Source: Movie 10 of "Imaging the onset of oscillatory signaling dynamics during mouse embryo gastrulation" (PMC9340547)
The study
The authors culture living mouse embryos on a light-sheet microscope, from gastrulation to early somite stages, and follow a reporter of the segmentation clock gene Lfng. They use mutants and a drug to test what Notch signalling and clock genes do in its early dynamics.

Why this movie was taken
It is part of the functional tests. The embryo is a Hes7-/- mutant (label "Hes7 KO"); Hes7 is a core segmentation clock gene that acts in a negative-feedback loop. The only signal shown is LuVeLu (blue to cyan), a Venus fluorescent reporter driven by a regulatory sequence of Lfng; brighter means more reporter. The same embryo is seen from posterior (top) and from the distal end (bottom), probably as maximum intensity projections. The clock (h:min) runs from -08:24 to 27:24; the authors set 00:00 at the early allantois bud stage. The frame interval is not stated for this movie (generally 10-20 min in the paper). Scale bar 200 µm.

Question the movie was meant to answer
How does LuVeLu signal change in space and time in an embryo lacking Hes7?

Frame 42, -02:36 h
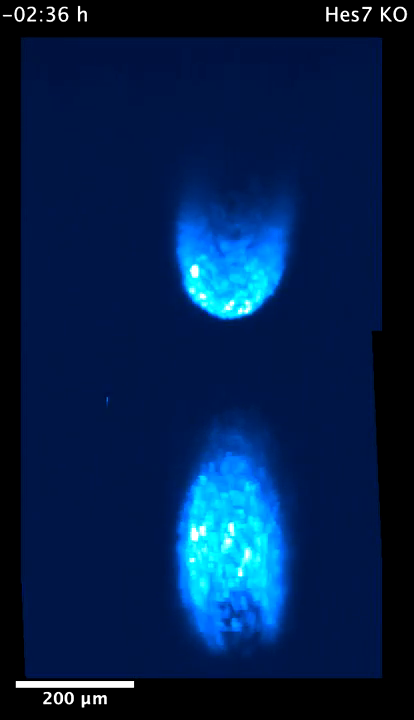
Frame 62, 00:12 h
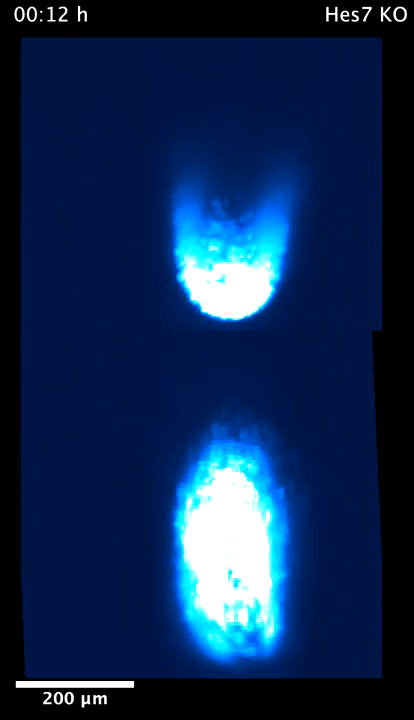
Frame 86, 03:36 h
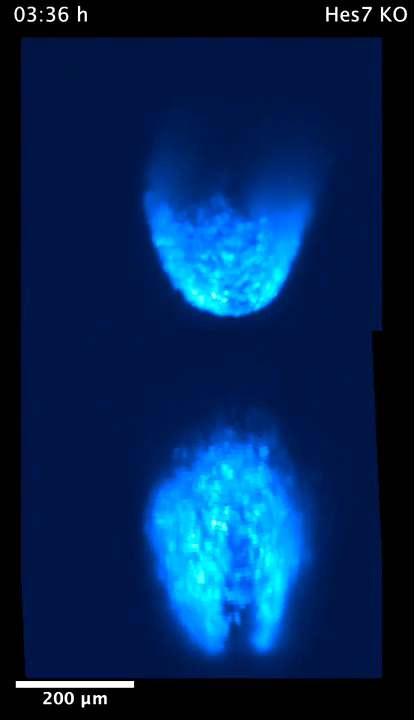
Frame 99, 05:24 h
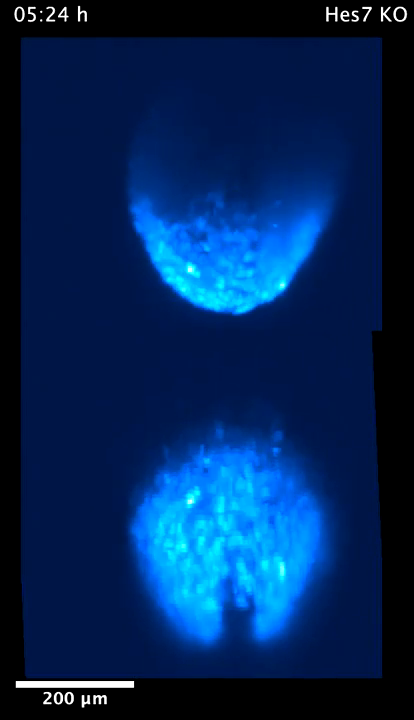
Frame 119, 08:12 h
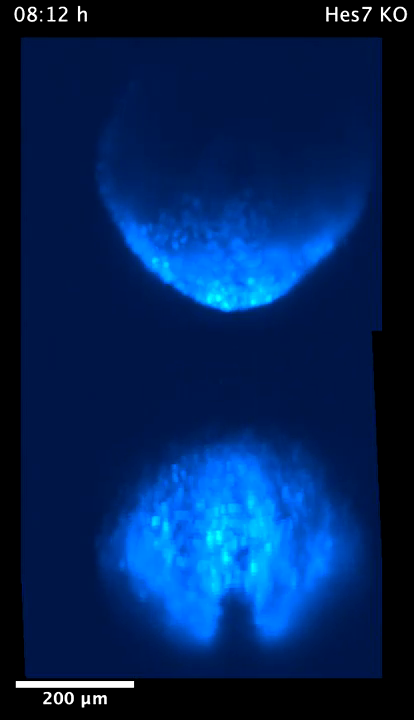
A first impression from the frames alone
The end of the broad Lfng pulse coincides with the start of tissue widening. Seen: the expressing domain stays close to 200 µm wide from the first frame until about 00:48 while LuVeLu climbs to saturation. It then widens continuously, reaching well over 300 µm by about 05:24, and the fall from saturation starts in the same window. Known: Venus in LuVeLu is short-lived, and this stage brings exocoelom expansion and changes in cup shape. Inference: promoter shutdown and tissue spreading may share one developmental trigger. Alternatively, changed tissue geometry or cell density may alter Notch, Wnt or FGF input, or thinning may exaggerate the fall in projection. The steep loss in individual bright distal cells argues against thinning alone. Hes7 is not needed for either event. The study's control embryo also falls at this stage, so this is probably not specific to the mutant.

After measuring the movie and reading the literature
Reporter fade and embryo widening only loosely timed
In one Hes7-mutant mouse embryo a clock-gene reporter fades just as the tissue speeds up its widening, but among eight other embryos from the same paper only one clearly shows the same tight match, while others speed up hours later or show no speed-up at the fade.

Tests that could not be run: per-cell 3D reporter in several Hes7-null embryos, and mechanical delay of expansion. Cause is therefore untested.

Around early bud stage the mouse egg cylinder expands while nascent mesoderm shows a broad pulse of Lfng reporter. The first reader saw the pulse end as the tissue began to widen and proposed a shared trigger or an effect of geometry on signalling.

For this one embryo the description holds. Its LuVeLu domain is about 188 µm wide until -3.5 h, 222 µm at 0.4 h and 344 µm at 5.4 h; the bend comes at 1.0-1.1 h, while brightness is 10% down at 1.6 h and half down at 3.0 h. Across 18 choices of threshold and window the bend stays within 0.4 h of the 10% fall. Slow widening precedes it, the display is clipped, and an unusually flattened cup seems partly to round up.

The tight link does not generalise. Of eight embryos in five other movies, one repeats it robustly, three do so only for some windows, and four never do. Under DAPT the bend lies about 4.9 h after the 10% fall and after the half-fall. In Movie 5 and one Movie 3 embryo widening slows after the peak. In Movie 4 a nuclear marker outlines the tissue independently: 18.5-23.5 µm/h before the peak, 14-22 after. All six other embryos with enough footage widen before their peak.

Some results go the other way. Three of those six speed up 1.3-2.0-fold just after the peak, and two of them widen beforehand no faster than the mutant. Six of nine median bends, this embryo included, lie within about 2 h of the fall, and a knock-in embryo in Fig. S5B looks wider as it fades. A loose stage association therefore stays open; DAPT is a single embryo and may itself delay growth.

The fall is not mainly thinning: distal area grows 1.16-fold from 0.6 to 4.0 h while clipped integrated signal drops about 27%, and the authors' profile falls about 2.5-fold (Fig. 3B). Oxygen can brighten Venus but hardly dim it. The reader is also right that neither event needs Hes7 in this embryo.

The source paper plots the fall in all conditions and, for controls, a growing field in an unscaled kymograph, without claiming a locked onset. Exocoelom enlargement is known to run from late streak into early bud. Drosophila work shows what a demonstrated link requires.

Verdict (inference): two events of the same stage, loosely timed, close together in this embryo.

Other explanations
1. Common trigger with tight timing: about 8%. For: Movie 10 (18/18 fits) and one Movie 3 embryo. Against: lag medians -0.6 to +5 h, the reader's own refutation criterion. Needed test, per-cell normalised LuVeLu in several Hes7-null embryos, cannot be run here.
2. Widening (geometry/density) drives the fall: about 5%. Against: widening before the peak while LuVeLu rises in 6 of 6; fall precedes the bend in DAPT. Needed mechanical delay of expansion: not done.
3. The fall permits widening: about 6%. Order fits several embryos, but not the pre-peak widening or slowing in two embryos; no mechanism tested.
4. Thinning/dilution as main cause of the fall: about 5%. Against: distal area grows 1.16-fold from 0.6 to 4.0 h while clipped integrated display signal drops about 27%, and Fig. 3B falls about 2.5-fold. A small share is not excluded; no per-cell 3D data.
5. Imaging artefact: about 4%. Raised O2 brightens Venus (Methods; Fig. S6) and could distort a rise, not make a fall; O2 timing in Movie 10 is not stated. Clipping shifts peak times; bleaching cannot be separated because there is no second channel in Movie 10.

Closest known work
PMC9340547 (opened; source, nearest): same embryos, same pulse, fall and growth, field length plotted for controls. It does not test embryo-by-embryo timing; that test, with a mostly negative result, is all that is left as new.
PMC3163621 (opened, passages): fixed staged mouse embryos; exocoelom forms at late streak/no bud and enlarges through early bud. Same stage and tissue expansion, no Lfng or Notch.
PMC9183233 (opened, passages): Drosophila; Notch-responsive enhancer transcription rises with the start of mesoderm invagination and shifts in gastrulation mutants. Same idea, but a rise, and with embryo-by-embryo correlation and perturbation.
PMC9382117 (not opened, abstract opening only): size expansion and morphogenesis in a Pold1 hypomorph; no clock reporter.

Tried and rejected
Saturated-pixel count as brightness: clipped. Fixed threshold alone: brightness bias, so a row-relative threshold was added. Single-window bend fits: window-dependent outside Movie 10, DAPT and Movie 3 second and fourth embryos, so they were replaced by 18 fits per embryo; my earlier reading that three of four Movie 3 embryos bend 2-6 h late is withdrawn. Movie 4 LuVeLu trace breaks up after about 9 h, replaced by the H2B outline at fixed heights. First 2 h of Movie 5 dropped for stated re-orientation distortion. LuVeLu width in Movies 3 and 5 may include spread of expression round the flanks and so overstate pre-peak tissue widening; only Movie 4 has an independent outline. Rbpj-/- Movie 9 not opened (limit of five). One call failed on a print error.

